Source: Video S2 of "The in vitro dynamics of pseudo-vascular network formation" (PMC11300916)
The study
The authors combine time-lapse microscopy, open-source image analysis and statistical modelling to follow how several cancer cell lines arrange themselves over time on a basement membrane gel. The culture assay is adapted from one used for endothelial cells and is used to study vasculogenic mimicry, in which cancer cells take on an endothelial-like behaviour.

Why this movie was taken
It is the example for MDA-MB-231, a human breast cancer line; companion movies show the other lines. About 60,000 cells in 300 µl of endothelial basal medium (EBM-2) were seeded per well of a 24-well plate coated with basement membrane extract. No drug is named for this movie, so the cells are probably untreated. Single panel, label-free phase contrast, 4x, Incucyte S3; no fluorescent markers. Each well was imaged in four quadrants; the gel surface curves (meniscus) near the well edge. One image per hour; the printed clock runs from 0 h to 1 d 20 h (44 h). Scale bar 1 mm; field 4.34 x 3.25 mm.

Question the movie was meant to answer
How does the arrangement of these cells on the gel change over time, if at all, and how lasting is any arrangement?

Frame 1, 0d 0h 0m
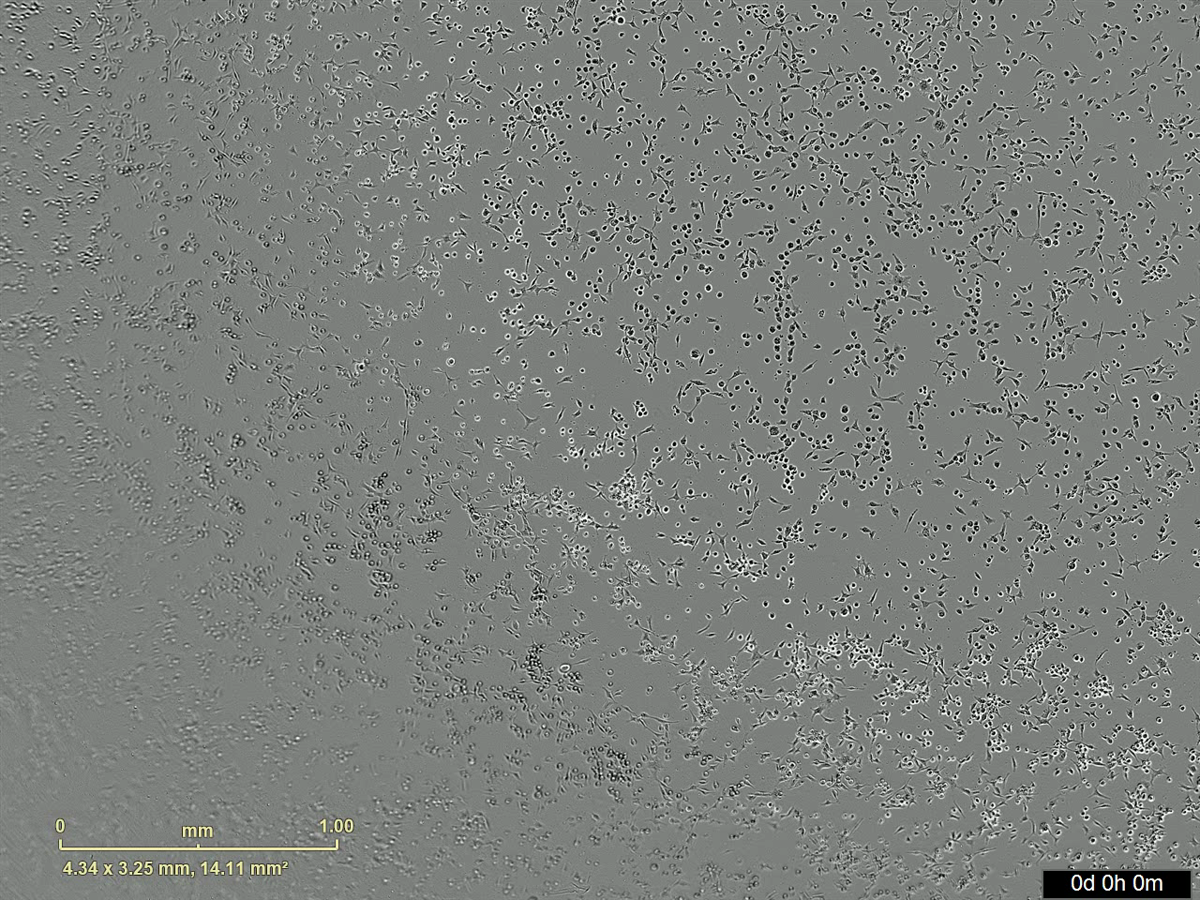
MDA-MB-231 cells, a mesenchymal, highly motile triple-negative breast cancer line, have been seeded on a soft gel rich in laminin and collagen IV. From other work, such cells grip the gel through integrins, push out actin-driven protrusions and pull with actomyosin. They make little E-cadherin, so their contacts with each other tend to be loose. Endothelial cells on the same kind of gel pull on the matrix and align along the strained lines between them, forming cords around open meshes within hours, which later break down. The experiment asks whether these cancer cells do the same, and whether any pattern lasts.

The population is now attaching and starting to spread, with no network yet. Many cells are still round, singly or in short chains and small clumps, while others are already spindle-shaped or star-shaped with short processes, a few touching neighbours. Since spreading takes time, the clock probably started some time after seeding. The clumps more likely reflect uneven settling or incomplete dissociation than active gathering, though one frame cannot separate these. Toward the curved gel edge the cells lie out of focus, so their shape there cannot be judged.

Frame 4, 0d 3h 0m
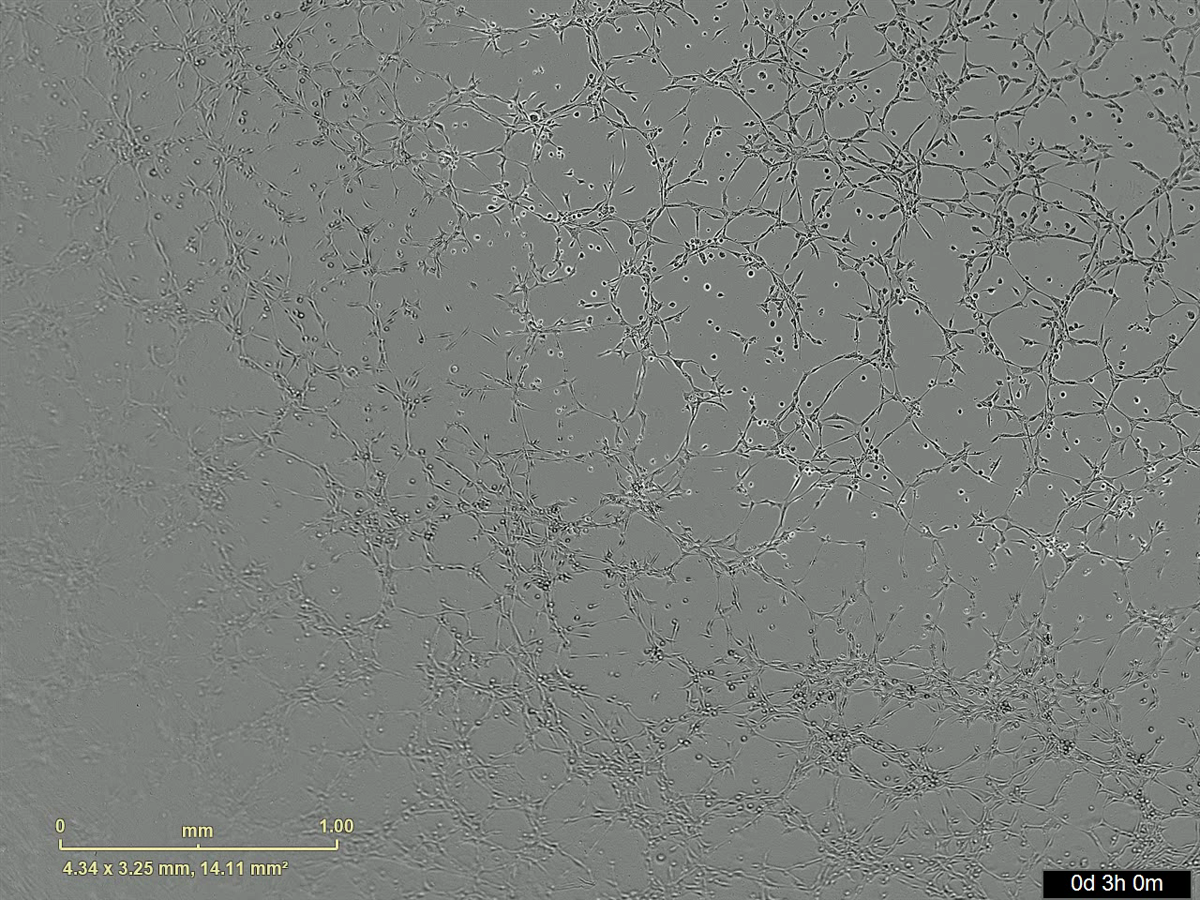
The cells have organised into a network within three hours, far too quickly for division to explain it, so existing cells have changed shape and moved. Most are now spindle-shaped and joined end to end or side by side in cords, around meshes roughly 0.2-0.4 mm wide. The main layout was in place by 2 h; the last hour mostly cleared the meshes and drew the cords straighter.

Several of the initial clumps have become nodes where cords meet, so uneven settling probably seeded the pattern. Clustered cells likely pull hardest on the soft gel, and neighbours align and crawl along the strained matrix between clusters; chemical attraction could contribute, and gel strain is not visible here. Where cells were denser, toward the gel edge, the cords are thicker, multicellular bands. Some round cells remain stranded in the meshes, perhaps poorly attached or dying. This resembles endothelial cord formation, but phase contrast cannot show whether any cord has a lumen.

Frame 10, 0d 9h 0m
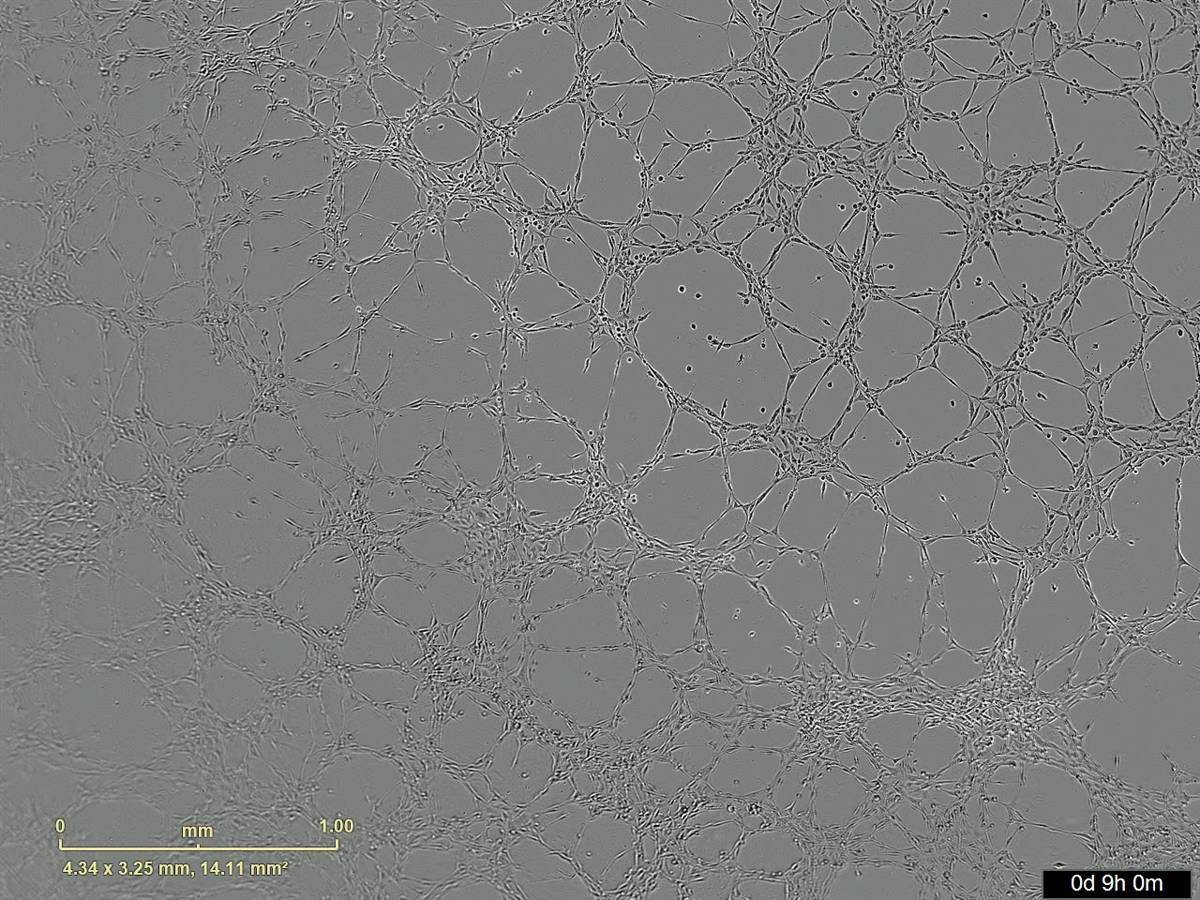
The network is maturing rather than dissolving: cells keep leaving the meshes and gathering into cords and nodes, so the open spaces become cleaner and rounder, many now 0.3-0.5 mm wide. The layout from 3 h is largely kept, and most of the clearing came by about 5-6 h, with slower thickening and tightening afterwards. Cords that were loose chains are now often several cells wide, and the largest nodes, especially the band nearer the gel edge, have become dense patches of aligned, spindle-shaped cells.

Far fewer round cells remain in the meshes. My earlier suggestion that they were poorly attached or dying is therefore weakened: many were probably late spreaders that joined the cords, though some may have detached. Smooth, curved mesh borders and straight bridging strands fit a network under actomyosin tension, with cells crawling along existing cords as contact guides; tension itself is not measured here. Focus shifts at 4 and 8 h change contrast, not the pattern.

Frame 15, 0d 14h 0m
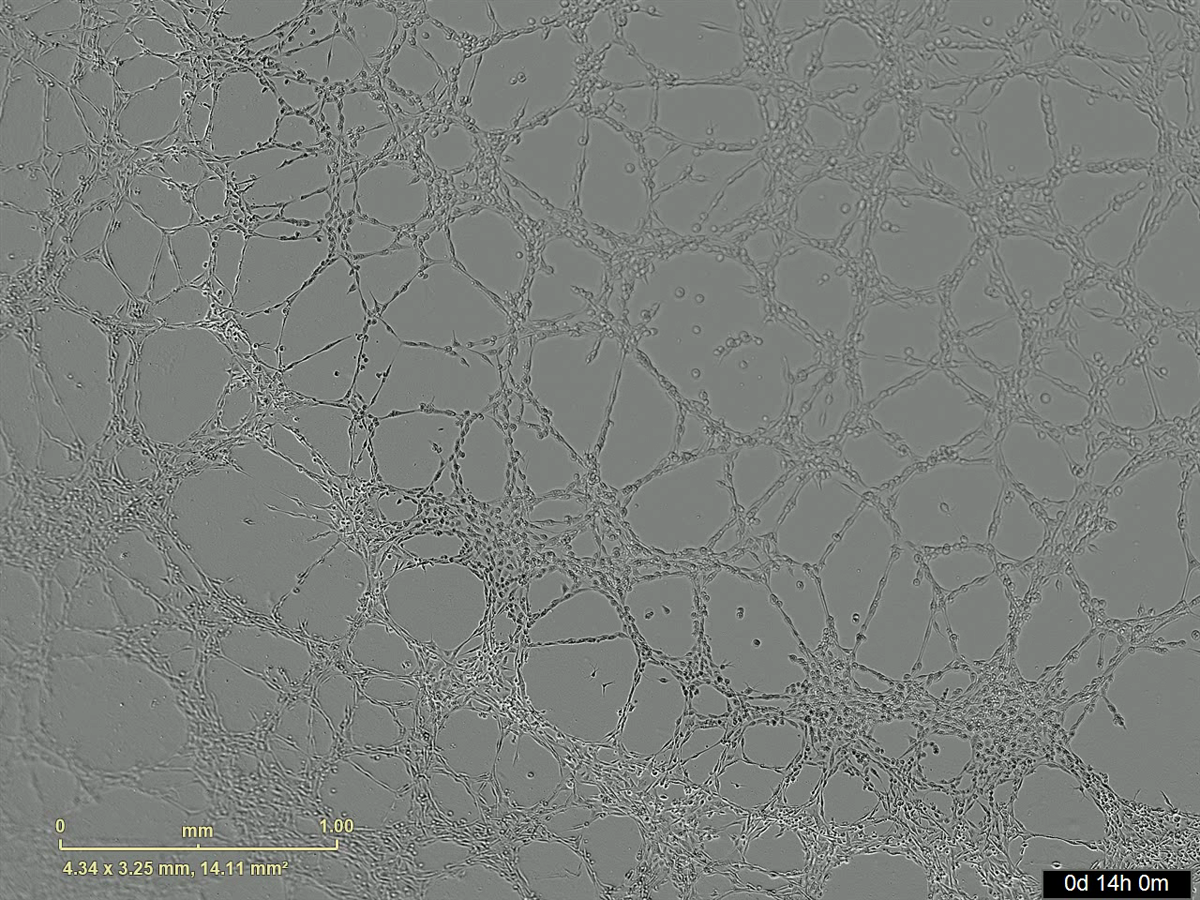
The cells keep the main cords and nodes between 9 and 14 h, but they are already exchanging thin links, so this is a slow turnover rather than a standstill. At the lower right border of the large central mesh, one stretched spindle cell still joined two nodes at 10 h; by 11 h it has let go at the upper end and keeps only a free, pointed process, so that mesh opens into its neighbour. In the next mesh to the right, a spindle cell does the reverse: it reaches out from a node from 11 h and by 13 h spans nearly 0.3 mm to the opposite cord. Cells thus probably probe, hold or lose contact one at a time. Other thin strands persist, such as the bridge across a large mesh beside the dense lower band.

Four isolated round cells in the central mesh have moved no more than about 0.02 mm in five hours. They may be weakly attached, inactive or dead; stillness alone cannot tell.

The rounder look at 14 h is a focus change. It sharpens the denser bands nearer the gel edge, where a thin strand that crossed the largest opening at 8 h now survives only as free-ended outgrowths.

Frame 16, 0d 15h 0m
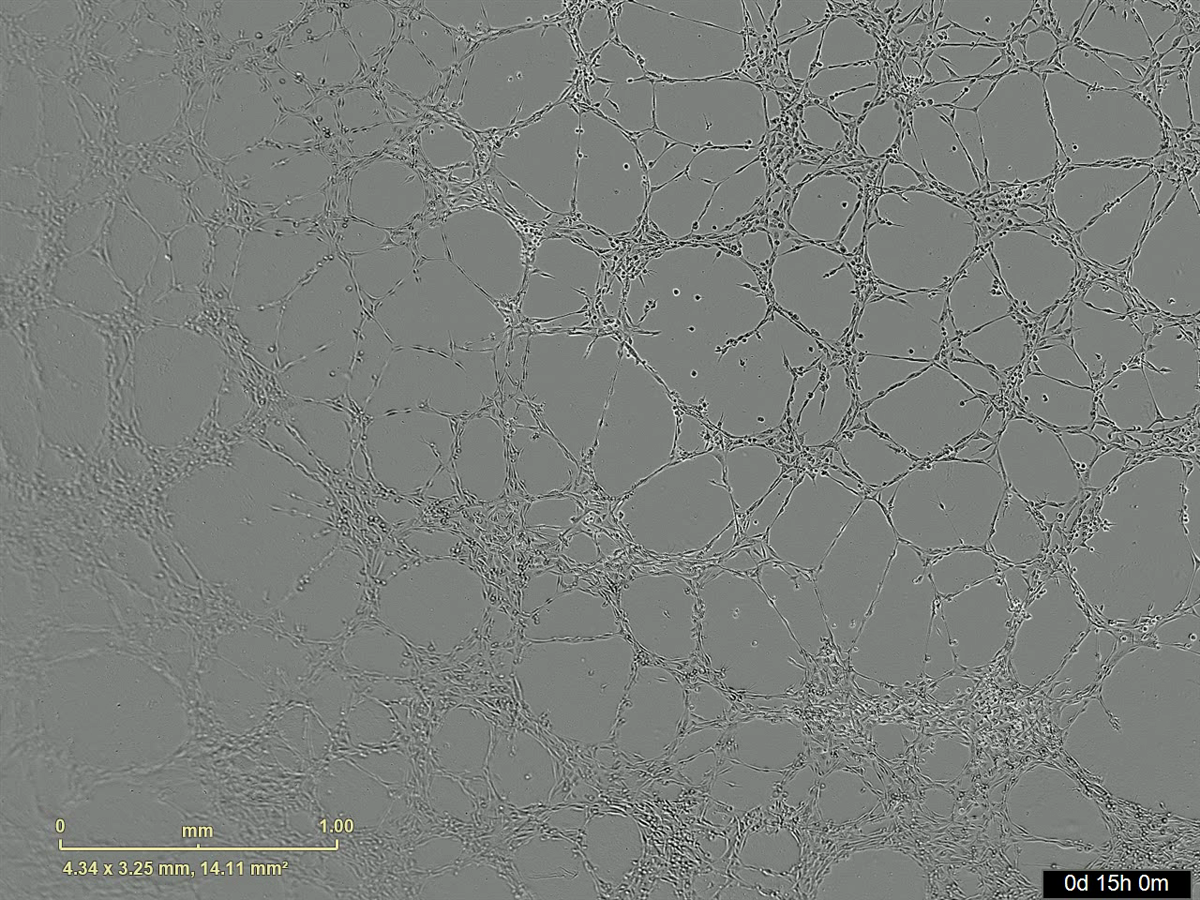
The network holds steady through this hour: the cells keep the same cords, nodes and meshes, and no cord clearly breaks or forms. Even the thin bridge across the large mesh beside the dense lower band is intact, and so is the new strand in the mesh right of the central one. This fits pulling forces that are close to balanced and adhesions that hold for now, though neither is measured here.

The focal plane has moved again, and cells that looked round and beaded at 14 h in the middle and upper right of the field now appear as slender spindles, some with pointed processes reaching into the meshes. This supports the earlier reading that the apparent rounding was optical. The cells have probably stayed spread and polarised throughout, while those nearer the gel edge are now too blurred to judge.

The isolated round cells in the large central mesh stay close to their places, as do two small spiky cells in the mesh below the bridge. From the central mesh's left border, anchored cells now send outgrowths toward them, one ending about 0.1 mm from the nearest straggler. One hour of little movement cannot show whether the stragglers are dead or merely waiting for contact.

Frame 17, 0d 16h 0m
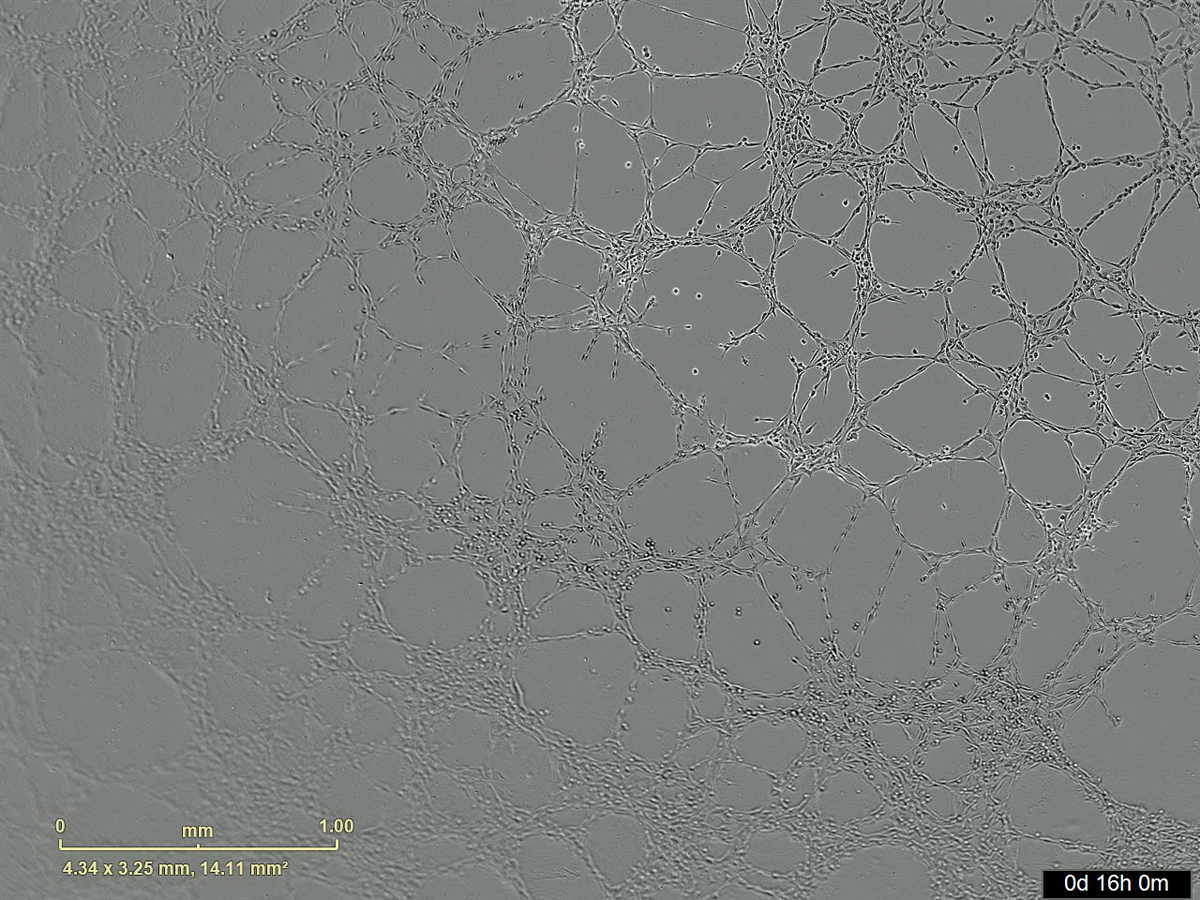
The network keeps its overall architecture while its weakest links continue to give way. The single-file strand that divided the mesh left of the large central mesh, continuous at 15 h, now has a gap of nearly 0.2 mm, with short stubs of spindle cells still attached to the nodes at each end. Cells probably lost end-to-end contact and were drawn back toward the nodes. E-cadherin-poor contacts may yield first where only one cell carries the load, though crawling apart would look the same. A second thin strand, above the dense lower band, looks beaded, but it can still be traced and the beading is probably a focus effect.

Any balance of forces therefore holds for the thick cords, which persist with their nodes, but not for every strand. Opening a link merges spaces into a larger mesh, so this is local pruning, not general collapse.

The four isolated round cells in the central mesh are still separate, but an outgrowth from the left border has lengthened until its tip lies within about 0.1 mm of the nearest. The rounder-looking cells in the dense band probably reflect focus.

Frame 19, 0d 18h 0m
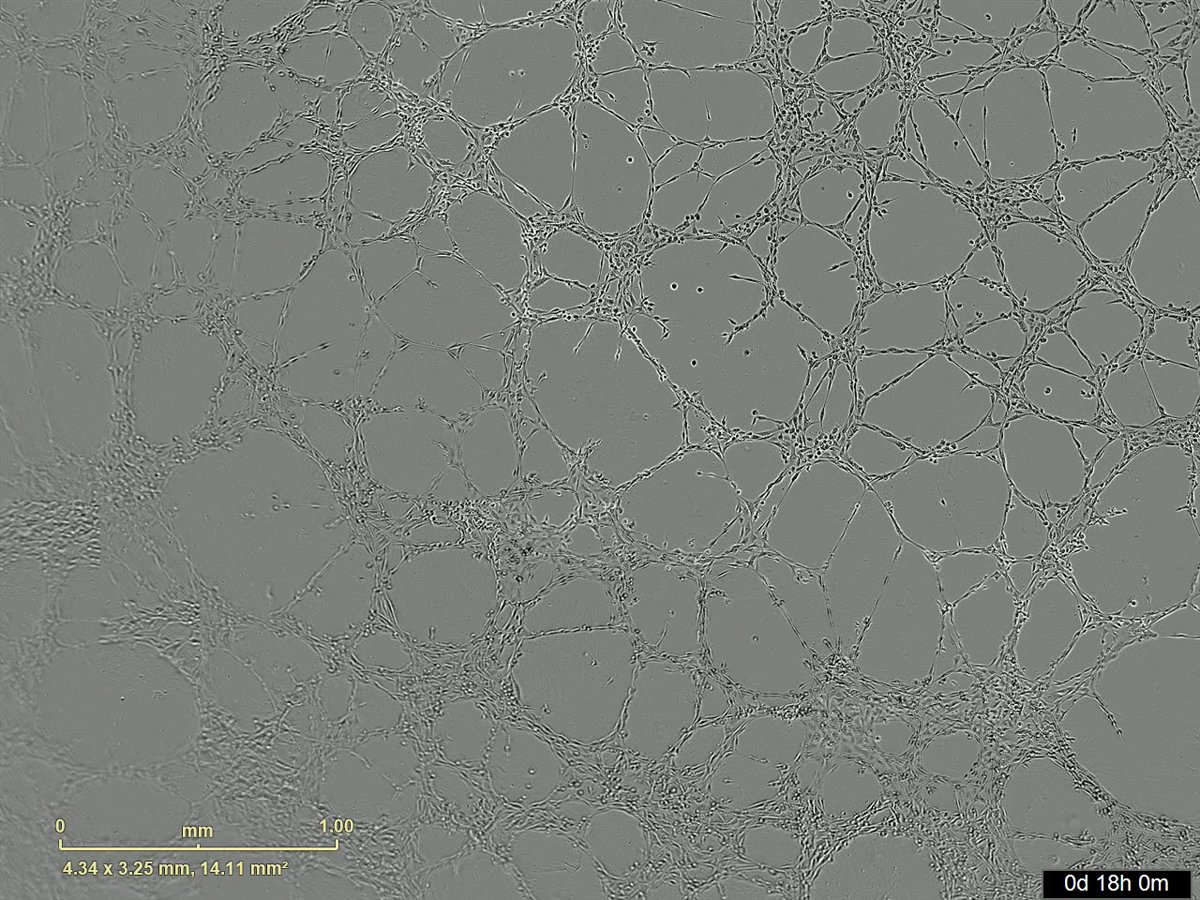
The cells are still pruning their weakest links while the main cords hold, so the network is being remodelled locally rather than collapsing. The strand that parted by 16 h has not been rebuilt. The stub at its lower node has drawn in slightly, which fits cells shortening or crawling back once they lose a partner across the gap. Another single-file strand, crossing the mesh up and left of the large central one, is intact: its spindle cells crowd toward the upper end and a long, fine process carries the link down to the lower node.

The network is also gathering in a loose cell. In the central mesh, one of the four round stragglers disappears as a separate cell by 17 h, just as the outgrowth from the left border gains a cell at its tip. It was probably caught by contact with this anchored arm, and so was neither dead nor unable to adhere. The other three remain apart.

Just left of the central mesh, a slender crosspiece now looks sturdier between two rounded openings, probably because cells crowded onto it. A focus shift resolves cells nearer the gel edge as aligned spindles in dense bands.

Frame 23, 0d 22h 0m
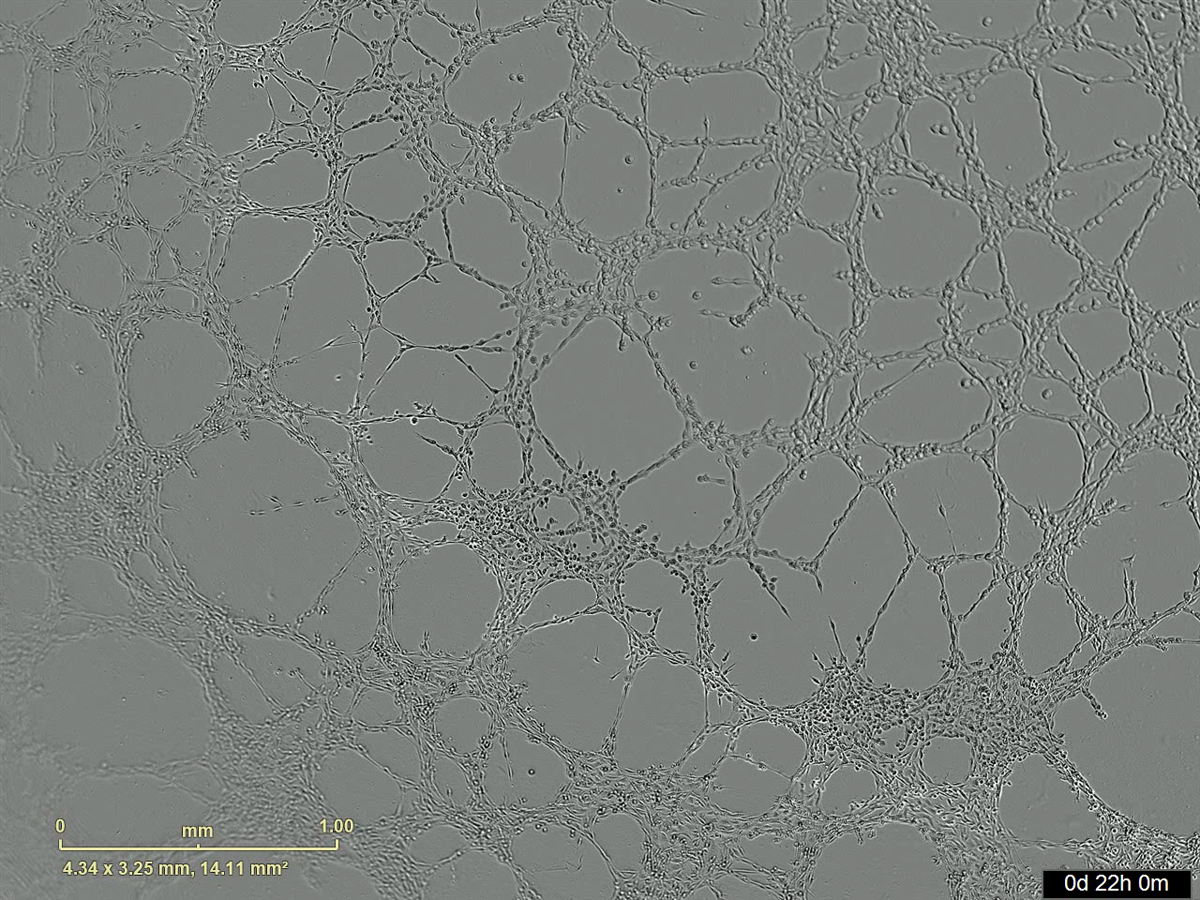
The cells are now rewiring the network as well as pruning it. The strand that parted by 16 h was not rebuilt along its old path. Instead, spindle cells at its upper node reached sideways, and by 21-22 h a continuous strand joins that node to the cord bounding the mesh on the left. Free-ended cells probably keep probing until they touch a neighbour, while the lower stub has mostly merged into its node. Just left of the central mesh, a small opening narrows as the cells bordering it draw together.

Losses outnumber this gain. Above the dense lower band, two neighbouring single-file strands part in turn, the first by 19 h and the second between 21 and 22 h, so three openings merge into one. The first failure may have shifted load onto the second, though independent failures would look alike. A third strand beside them holds.

In the central mesh, the straggler nearest the left cord has shifted roughly 0.05 mm toward it since 18 h, and a fine process from that cord reaches it at 21 h, so it may be being gathered in. The widespread rounded look at 22 h comes with another focus shift.

